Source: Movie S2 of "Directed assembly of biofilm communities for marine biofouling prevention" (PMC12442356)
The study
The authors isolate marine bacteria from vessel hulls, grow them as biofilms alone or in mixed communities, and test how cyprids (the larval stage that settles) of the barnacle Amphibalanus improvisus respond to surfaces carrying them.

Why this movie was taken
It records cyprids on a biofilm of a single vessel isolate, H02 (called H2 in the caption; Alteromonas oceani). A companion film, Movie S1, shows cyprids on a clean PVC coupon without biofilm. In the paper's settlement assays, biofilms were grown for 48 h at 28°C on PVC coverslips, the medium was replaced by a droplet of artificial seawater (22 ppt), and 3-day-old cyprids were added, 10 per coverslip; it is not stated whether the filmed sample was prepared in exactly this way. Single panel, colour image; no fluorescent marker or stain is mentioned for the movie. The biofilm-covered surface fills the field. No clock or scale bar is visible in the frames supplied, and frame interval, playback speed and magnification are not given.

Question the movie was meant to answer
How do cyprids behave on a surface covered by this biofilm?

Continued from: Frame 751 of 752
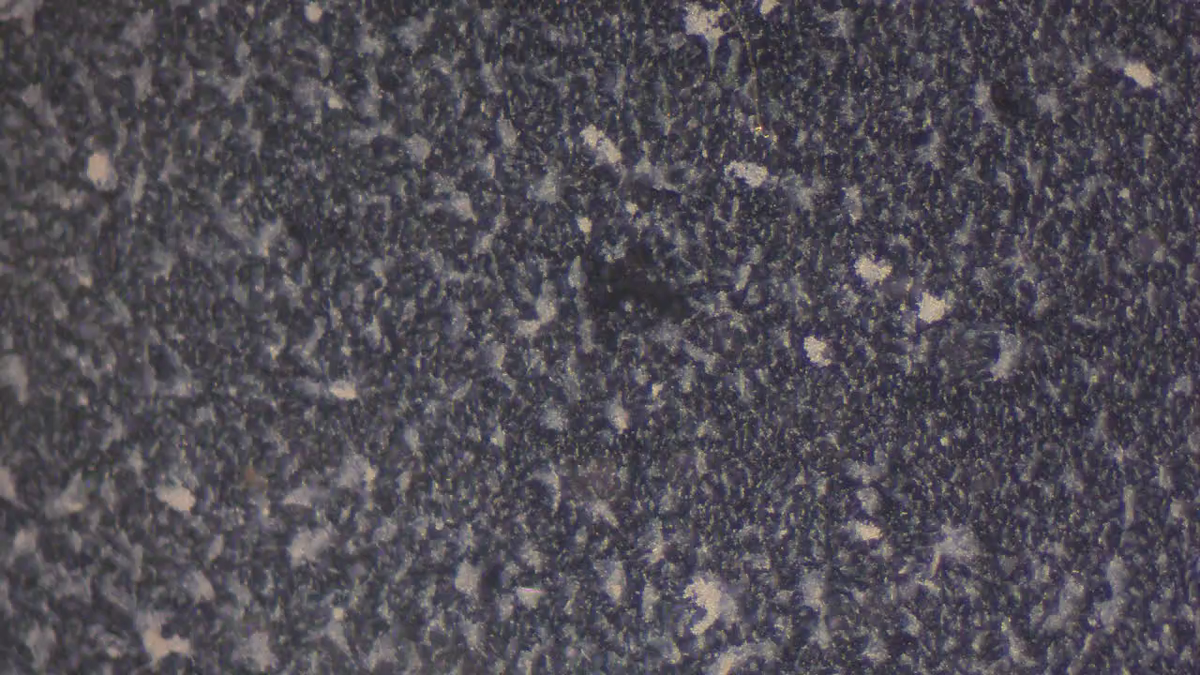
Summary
A barnacle cyprid explores a surface with antennules that can grip temporarily, while its thoracic limbs supply swimming thrust. Here, the two often worked against each other on the *Alteromonas oceani* mat. The larva began with its antennules extended (frame 1). By frame 95 it had swung twice around nearly fixed tips, and by frame 149 a tip had moved, so that hold was reversible. It then tilted head-down, pivoted and slid sideways (frames 181–281) without leaving. Visible limb beats mainly turned the body around the front end (frames 381–519), as expected if the antennules still held; shortly before frame 489, and again before 519, the larva seemed to tip up and over its own front. From frame 533 the front shifted more, suggesting slack or changing contacts, and around frame 697 the larva turned its front from side to side as if probing. It bolted at frame 699, streaked to the field edge by frame 703, paused there partly in view, then left by frame 711 and did not return. The mat stayed in place. Frame numbers are the only times available.

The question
The movie answers partly. This cyprid stayed on or close to one small area for most of the film, gripping, pivoting and kicking, then left without permanent attachment. Frames 95, 271, 409, 489 and 519 best show the front-end hold, frame 381 the limb beating, and frames 699–711 the departure. Walking with alternating antennule steps was never clearly resolved. Swinging the body about an antennule attachment is how inspection is defined in other work (PMC5378130). In the companion film on clean PVC, cyprids also hold by the antennules, tilt head-down and swing with limb setae spread. The pivoting therefore needs no biofilm, which favours inspection over a struggle in sticky matrix, without excluding some stickiness. One larva, with no time scale, cannot show whether the biofilm attracts, repels or traps cyprids.

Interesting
First, limb strokes repeatedly failed to free the larva while its antennule tips held (frames 409–519). I am fairly confident of a tether. Temporary adhesive is the likeliest cause, because larvae hold the same way on clean PVC, but matrix could add to it. High-speed side views, stained adhesive footprints and matrix-degrading enzymes could separate the two.

Second, the dark patch lies partly beneath the larva in frame 1 and remains in frame 751. Each part was already dark when the larva first uncovered it, and none was seen to darken. It is probably thin biofilm that predates most or all of the film, not a shadow. Earlier scraping is possible; its middle was hidden at first. Imaging a labelled biofilm before, during and after a visit would test this.

Third, the free end of a fine strand was displaced by about a third of a body length between frames 489 and 517, then stayed put. It moved as the rear and beating limbs swept across it, while the gripping antennule tip was about half a body length away. The limbs or their wake probably pushed it, so it is not good evidence for snagging. It does show that a kicking larva can disturb loose material on the mat.

